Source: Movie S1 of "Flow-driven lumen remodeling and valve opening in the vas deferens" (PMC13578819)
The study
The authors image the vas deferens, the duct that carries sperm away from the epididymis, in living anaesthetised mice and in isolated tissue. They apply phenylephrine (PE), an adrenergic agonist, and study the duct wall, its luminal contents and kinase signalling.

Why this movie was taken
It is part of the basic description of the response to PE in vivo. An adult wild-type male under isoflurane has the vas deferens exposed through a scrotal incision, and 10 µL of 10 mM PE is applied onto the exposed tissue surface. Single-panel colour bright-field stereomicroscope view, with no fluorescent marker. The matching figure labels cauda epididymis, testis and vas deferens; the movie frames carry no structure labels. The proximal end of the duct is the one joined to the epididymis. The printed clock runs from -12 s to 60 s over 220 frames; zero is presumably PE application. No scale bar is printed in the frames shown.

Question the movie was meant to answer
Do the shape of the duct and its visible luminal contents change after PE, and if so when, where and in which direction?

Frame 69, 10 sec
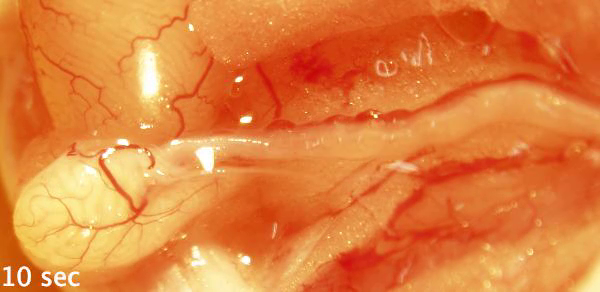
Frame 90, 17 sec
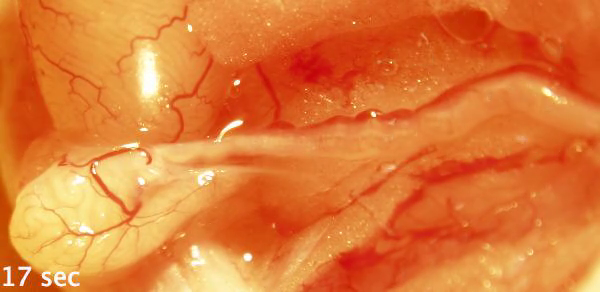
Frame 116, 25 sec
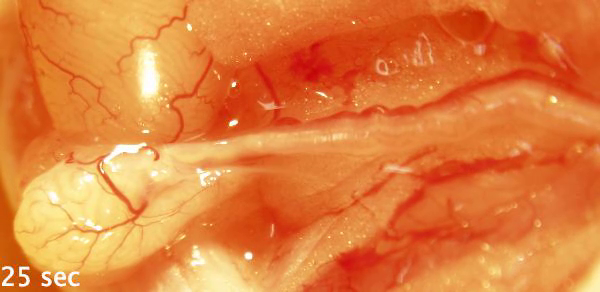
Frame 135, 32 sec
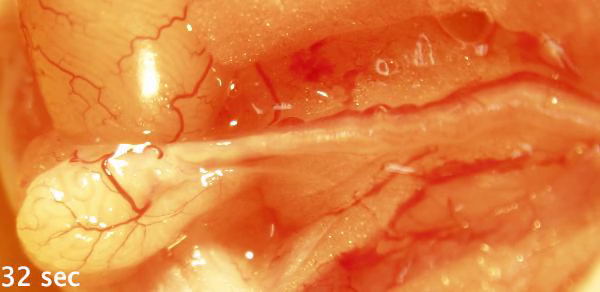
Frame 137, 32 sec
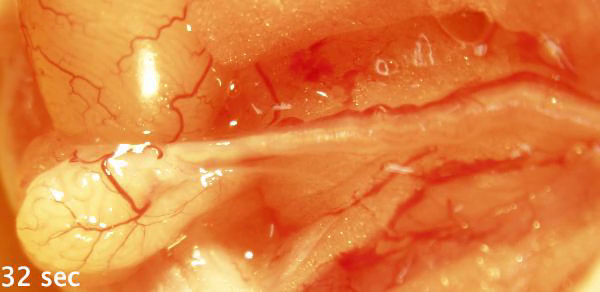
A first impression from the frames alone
The pale column enters only after the fast shortening has peaked and begun to reverse. Seen: the large pull on the cauda and the straightening occur at about 2-6 s with no pale band. The creamy band first appears beside the cauda at about 11-12 s, while the duct is lengthening. It then advances through the slow renewed shortening and the length plateau. Inference: the visible gross shortening is not itself the loading stroke. Early high wall force may keep the lumen shut, and easing of that force may let a still-pressurised cauda or proximal duct fill it. Longitudinal muscle (shape) and circular muscle or cauda (transport) may therefore be separable programmes. Simple transit delay or optical invisibility of a thin first column could also give the lag.

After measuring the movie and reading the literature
Visible sperm advance mostly during slow second shortening
In a drug-stimulated mouse sperm duct, the quick first pull is partly undone before a visible column of sperm appears, and most of the column's visible advance accompanies a slower second shortening, though what drives it was not tested.

What is missing comes first: no movie opened tests cause. None combines labelled sperm, lumen diameter and duct length through the first 15 s, and none has a ligation or blocker. What follows is a sequence, not a mechanism.

In Movie S1 the cauda epididymis is dragged about 19 px toward the duct by 3.8 s, slides back almost to its start by 14 s, and is drawn in again by about 10 px between 17 and 34 s. The testis reference hardly moves. Duct landmarks agree, but re-lengthening is only 1-3% in straight chords. A creamy column appears beside the cauda at about 11-12 s, and its front moves outward from 13 s proximally to about 21 s at x=350 and 43 s at x=410, with one station (x=380) rising early. Only the onset overlaps the return; most of the advance comes with the renewed shortening and plateau.

'No band during the pull' is weaker than stated. The whole duct turns pale at 3-9 s and then darkens, which could conceal a thin early column.

The order repeats in both other movies that cover the window and were measured, making three of three, one per condition. In the immotile-sperm knockout (S2) the duct straightens, bends back and re-straightens while the pale column climbs; its cauda template drifts one way, so the return rests on duct shape alone. In isolated tissue (S3) length falls to 397 px at 4.8 s, recovers to 411 px and falls to 357 px by 26 s; sperm leave the cut end at about 16-18 s, in the second shortening. The proximal part of S3 shows no rebound. In S8 labelled sperm already fill the proximal duct before the drug, and the main front does not visibly advance in five seconds. S4 was not measured.

The best reading, partly inferred, is a phasic-tonic contraction whose slow phase accompanies transport. Separation in time of the fast pull and visible transport is supported. Easing of wall force opening a shut lumen is not. Separate longitudinal and circular programmes cannot be judged.

The paper says transport becomes detectable once contraction stabilises at about 10 s, marks the front in Fig. 1C, and links ex vivo efflux to progressive shortening. It does not describe the rebound in the passages read, and Fig. 1 could not be viewed. Phasic-then-tonic adrenergic contraction is known from strips (PMC1550429). What remains new is small: a partial rebound between the phases, uneven along the duct.

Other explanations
1) Optical unmasking: pallor of the contracted, rolling, wet duct hides an early thin column until about 10 s. For: duct-wide brightness at 3-9 s which then fades. Against: a largely proximal-to-distal arrival continues to 43 s at x=410. About 35% that it affects the apparent onset; about 5% that it explains the advance.

2) Simple transit delay from transport begun by the first twitch. For: the paper says the wave immediately propelled sperm; efflux in S3 needs transit time. Against: in S1 the band starts next to the cauda, where transit distance is near zero, only at about 11-12 s. About 25%.

3) First reader's gating idea: early wall force shuts the lumen and easing lets it fill. For: onset overlaps the cauda return in S1 and the bend-back in S2 (2 of 3). Against: most advance is during renewed shortening (3 of 3); no proximal relaxation before efflux in S3; in S8 labelled sperm already fill the proximal duct before PE and the main front stays near x=420 px through 4-5 s (by eye, dimmed after the drop), so the lumen is not simply empty and shut. About 10%.

4) Drop, drift or handling artefact. Against: Fig. S1A PBS stills show no straightening at 10 s; testis reference nearly still. No vehicle movie was available. Under 5% for the main sequence.

5) Separate longitudinal and circular (or cauda) programmes: needs lumen diameter and wall layers at 0-15 s, not available in what I measured. Cannot tell.

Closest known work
Nearest: PMC13578819 (source, opened in parts). Same: about 10 s lag, fast then progressive shortening, transport in immotile-sperm knockout. Left over: the partial rebound between the two phases and its timing against the column. PMC1550429 (opened in passages): noradrenaline gives rat vas strips an initial rapid phasic then slow tonic contraction with spikes; human epididymal strips mainly tonic. Same two phases, no luminal transport. PMC3749770 (review, opened in passages): biphasic nerve-evoked contraction and separate longitudinal and circular layers, with P2X1 drive contracting longitudinal but not circular human muscle; no imaging. PMC11377391 and PMC4600378 (search abstracts only, not opened): biphasic nerve-evoked contraction in mouse and rabbit; no transport imaging.

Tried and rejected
Landmark A as a strain marker (close to a background vessel, barely moves in x). S2 cauda template as a contraction measure: low match scores at the ends and a one-way drift that does not show the return; line kymographs at y=135 and 165 used instead, and the disagreement is reported. First S3 tracking repeated with a red-subtracted channel and three pairs; one of the three pairs shows no rebound. S3 box brightness before 16 s is affected by the applied drop, so images were used for efflux onset. S4 opened but not quantified. Fig. 1 image not available. No frame interval found for S2 in the passages read, so no seconds given.

